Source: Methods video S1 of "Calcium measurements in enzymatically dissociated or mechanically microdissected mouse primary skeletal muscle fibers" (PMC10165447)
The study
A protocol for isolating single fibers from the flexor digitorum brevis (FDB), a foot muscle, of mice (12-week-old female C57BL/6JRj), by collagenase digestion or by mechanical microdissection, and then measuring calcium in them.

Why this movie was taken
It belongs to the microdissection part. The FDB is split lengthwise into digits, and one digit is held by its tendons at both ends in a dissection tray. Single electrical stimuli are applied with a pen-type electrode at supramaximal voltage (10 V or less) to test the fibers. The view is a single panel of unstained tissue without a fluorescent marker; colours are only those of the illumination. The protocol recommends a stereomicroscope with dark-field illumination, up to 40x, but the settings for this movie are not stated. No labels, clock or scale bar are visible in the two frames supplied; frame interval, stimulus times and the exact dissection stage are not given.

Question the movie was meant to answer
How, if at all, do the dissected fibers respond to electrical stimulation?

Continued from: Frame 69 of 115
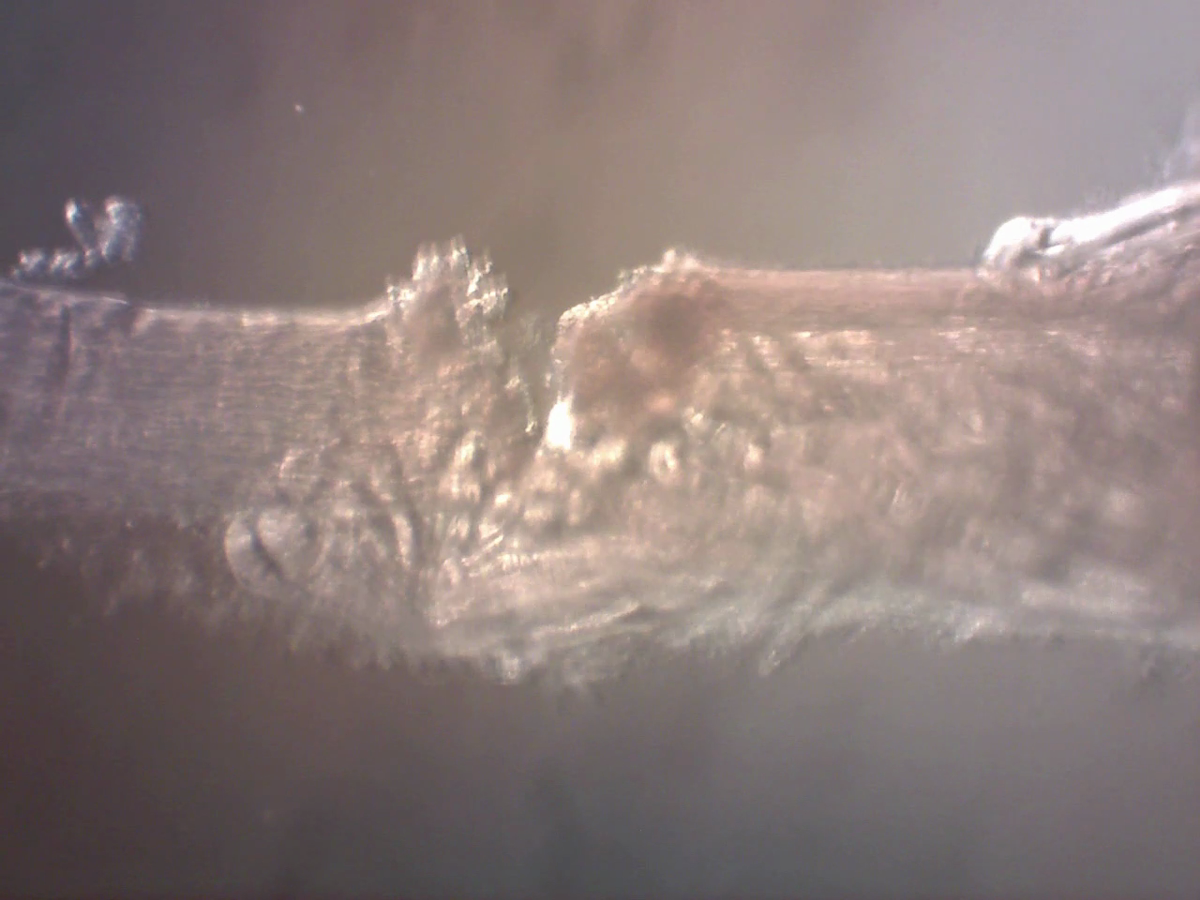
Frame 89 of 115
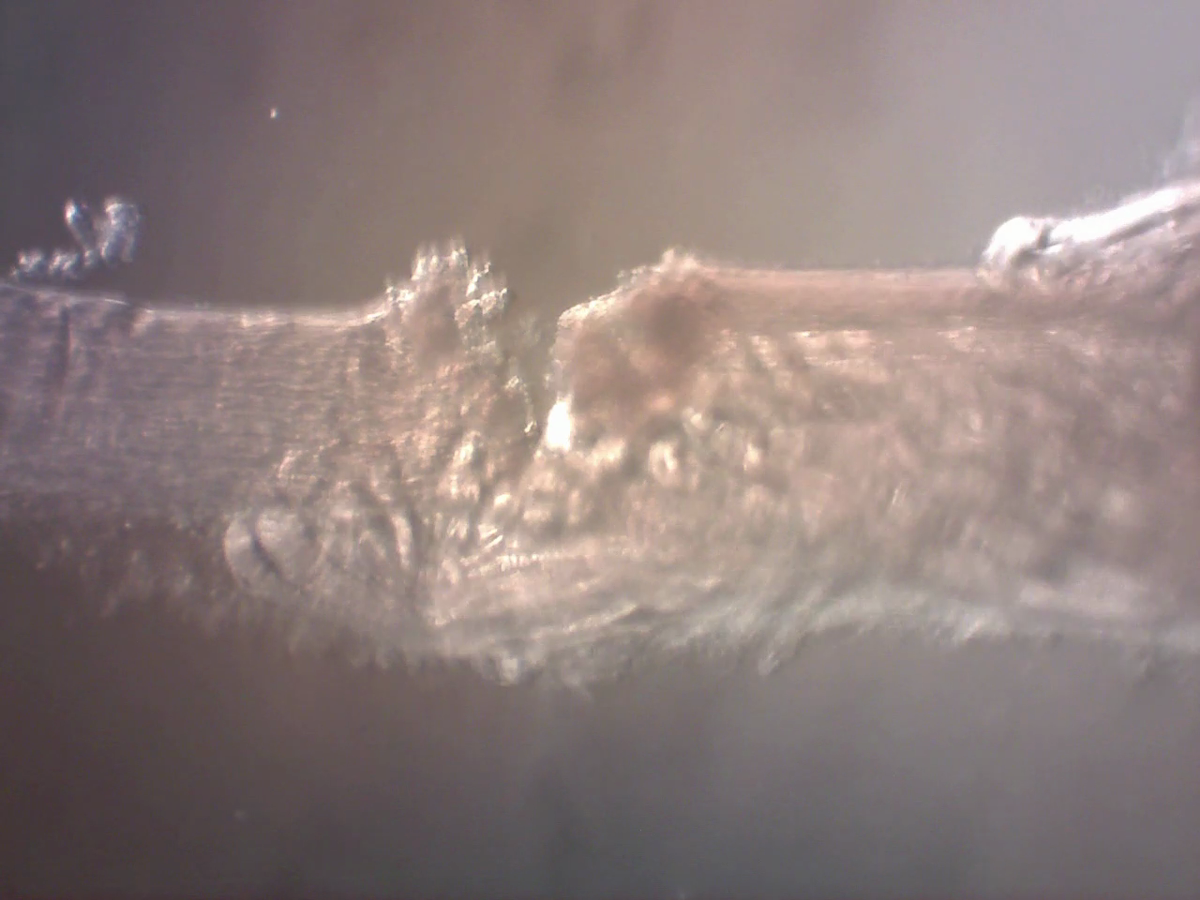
The muscle makes two more brief movements and shows no net change after them. It recovers from the frame 69 event by 74, is displaced at 79–82, rests from 84 to 88, and is displaced again at 89. At rest, the clotted faces, notch width and bridging strands match the rest before frame 69, so there is no visible contracture, no retraction of the torn ends and no tearing of the bridge.

The movement is real and undiminished. At 79 and 89 the upper fibers and their far attachment shift by about 2% of the bundle's thickness, away from the tear and toward the bridged side, the bridged margin slides toward the tear, the opposite clot and the strands jump toward the free margin, and the notch opens. Small granules on the bridged margin become streaks along that direction and are compact again at rest. Such opposite, region-by-region motion fits a short pull on a bundle hinged at its remaining bridge, as a paced twitch would give. The response has not visibly faded over these cycles, although force is not measured. Rhythmic contact by the electrode or a tug on a tendon could still produce the same pattern.

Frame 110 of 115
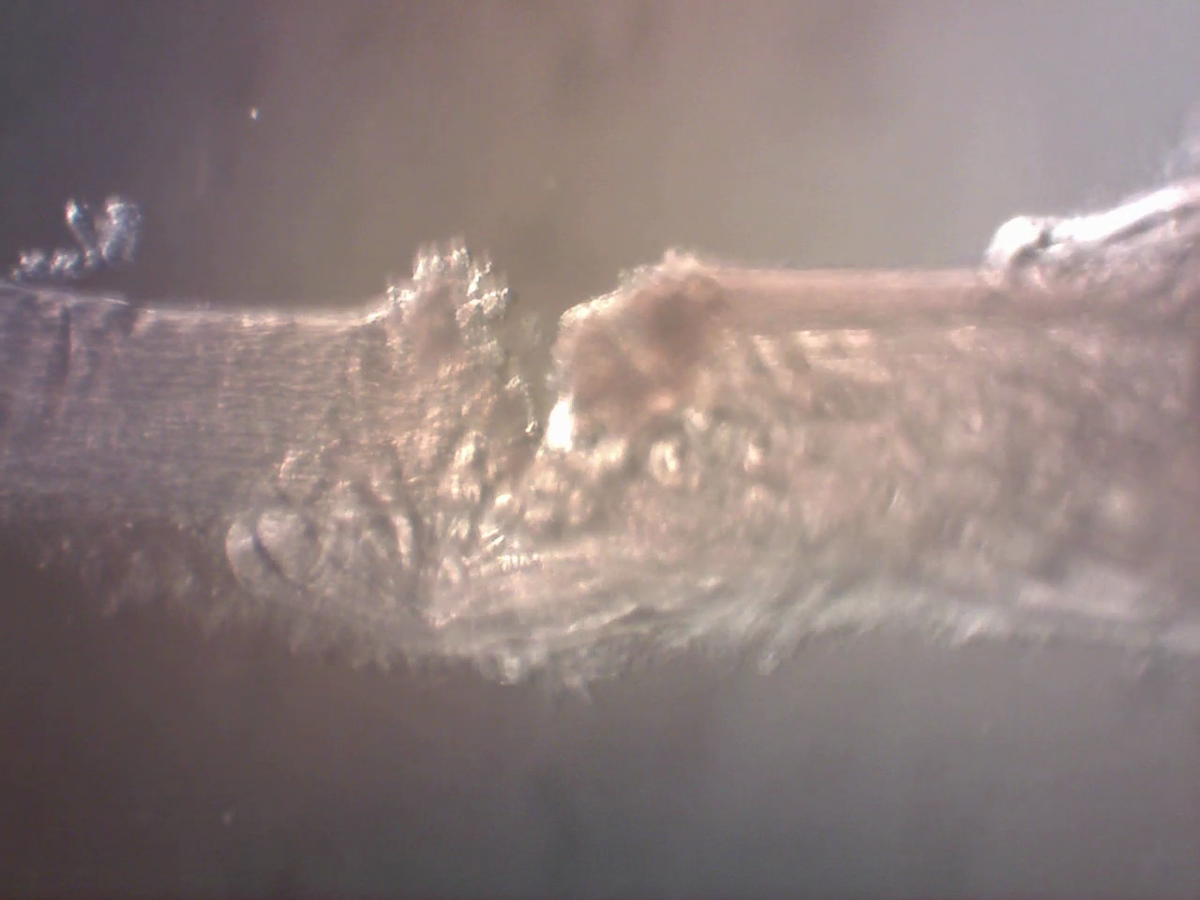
The muscle keeps the same resting shape and still makes one brief movement every ten frames or so, at 100–101 and again at 110. Between them the torn faces, notch and bridging strands return to their resting positions, so the fibers have built up no visible contracture and the bridge still carries the load without tearing.

Both movements are as large as any before them: the upper fibers shift by about 2% of the bundle's thickness toward the far attachment and the bridged side, the bridged margin slides toward the tear, and the opposite clot jumps toward the free margin. At 110 the torn faces show faint double outlines along these paths, so the tissue moved while the image was being taken and its peak excursion was probably larger than the average shift. The compliant injured region does stretch, as the open side of the notch widens for the length of the event. A free particle in the bath drifts on without being drawn out in the same way, which argues against shaking of the camera.

A paced twitch is the likelier cause, and its size gives no sign of fatigue. A regular push or tug on the preparation cannot be excluded; stimulus timing or a calcium signal would separate these.

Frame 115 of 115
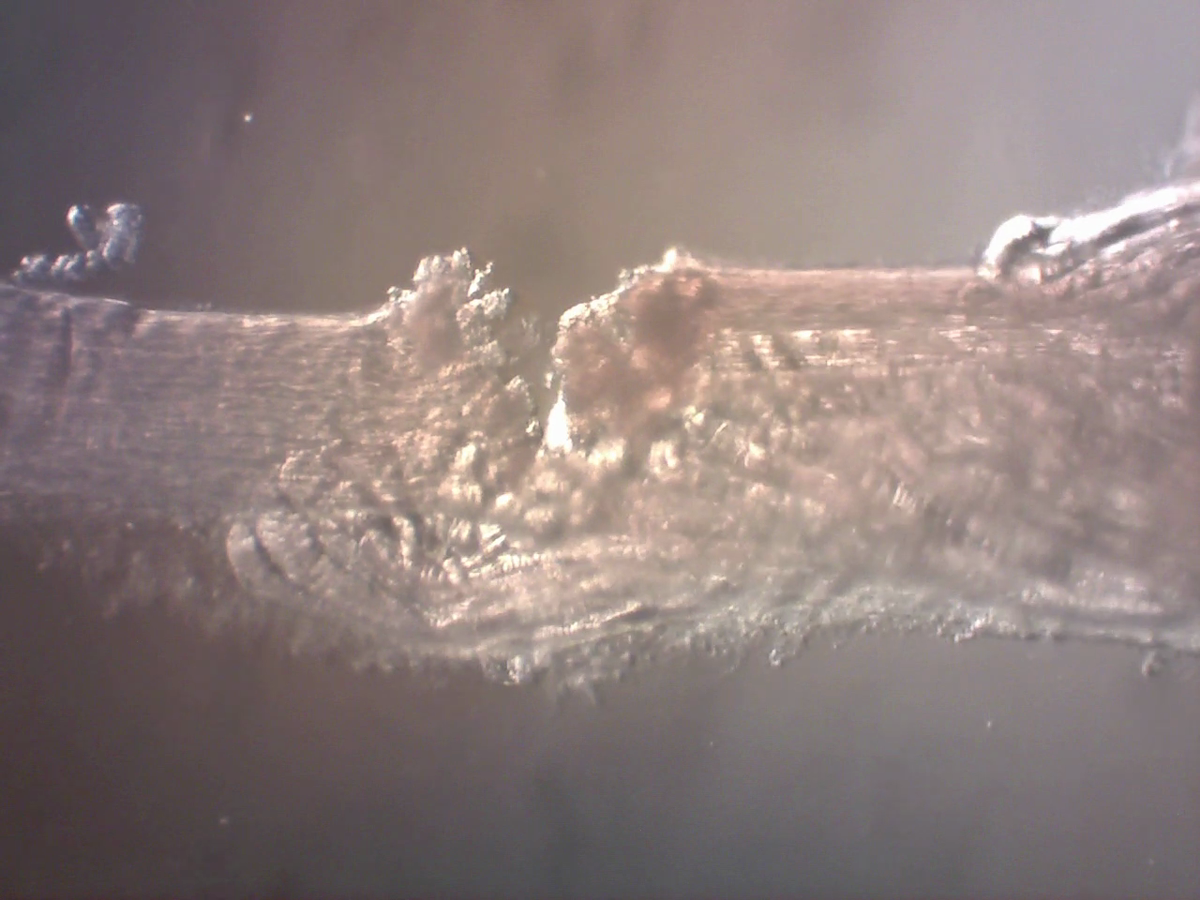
The muscle relaxes from its last movement and ends in its resting form. Between frames 112 and 113 the upper fibers slide back toward the notch and the free margin, the bridged margin slides back the other way, the opposite clot drops back, and the notch closes. A smaller remainder recovers by frame 115, when all parts lie within about 0.2% of the bundle's thickness of their positions before the movement. The return is therefore nearly complete, with no visible contracture or further tearing of the bridge.

The softened detail of frames 110–112 is mainly motion smear: granules on the bridged margin and points on the opposite clot are drawn out in different directions, each along its own path. A change of focus alone would blur a region evenly, and raising or shifting the whole mount would not send the two stumps different ways, although some movement in depth may accompany the swing.

This recovery fits relaxation of a twitch, in which calcium uptake and cross-bridge detachment let elastic tissue restore the bundle. It fits elastic recoil from a push almost as well, so without stimulus times or a calcium signal the sequence makes surviving excitation–contraction coupling probable but does not prove it.

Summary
In a healthy fiber, a pulse fires an action potential, Cav1.1 opens RyR1, and the released calcium lets myosin pull on actin until SERCA clears it. Here a torn FDB digit, still bridged along one edge, appears to twitch and relax in a steady rhythm. Tissue beyond the tear is displaced at frame 1, then at about 10–11, 18–22, 28–32, 38–42, 48–52, 59–63, 69–73, 79–82, 89–94, 100–101 and 110–112, and returns to nearly the same rest position each time.

Each event has the same form. Upper fibers shift toward the far attachment and the bridged side by about 1–2% of the bundle's thickness, the bridged margin slides toward the tear, and the open side of the notch widens briefly. From frame 59 the opposite clot and the bridging strands are also clearly seen to jump toward the free margin. Detail softens mainly because tissue moves during the exposure: it is drawn out along each region's own path, by up to about 5% of the thickness. The visible fibers hardly shorten along their length, so the bundle swings about its remaining bridge. Around frames 43–56 the whole preparation also settles by a little over 1% of its thickness. There is no visible contracture or further tearing. No clock is present, so times are frame numbers only.

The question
The movie answers partly. The digit probably responds to single pulses with brief, repeatable twitches, best seen by comparing rest at frame 9 with 10, and rest at 88 with 89. Twelve evenly spaced events, each returning to rest, fit paced pulses and argue against contracture or random disturbance. Late events are at least as large as early ones, so there is no obvious fatigue, but force is not measured and only about four distinct images cover each cycle, too few for twitch kinetics. The proof is incomplete: no electrode, stimulus marker or unstimulated control is visible, and a rhythmic push or tug could look similar. Which individual fibers respond cannot be resolved.

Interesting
1. The two stumps move differently: the muscle beyond the tear swings away and toward the bridged side, while the opposite clot and the bridge jump toward the free margin. A rise in tension through an off-center bridge would do this, and the clearer jump after frame 59 may only mean that later images caught a different phase (moderate confidence in the tension, low on its source). Filming at several hundred frames per second with a force transducer, before and after cutting the bridge, would test it.

2. The finely lined segment moves much less than the muscle. It could be tendon, or muscle that has lost excitability (moderate confidence that it is passive, low on why). Most FDB fibers are only about 500–700 µm long (PMC5905177), so uncut fibers could survive beside a torn region. Second-harmonic imaging would separate collagen from myosin, and a calcium dye during pulses would test excitability.

3. The injury stays contained although the notch is pulled open about once every ten frames. Membrane damage lets calcium in and drives hypercontraction in other muscle injuries (PMC11096208); such clots may seal torn ends here, or the bridging strands may carry the load and protect them (low confidence). A membrane-impermeant dye with calcium imaging, in normal and low-calcium bath, would show whether torn fibers seal and whether calcium spreads along them.

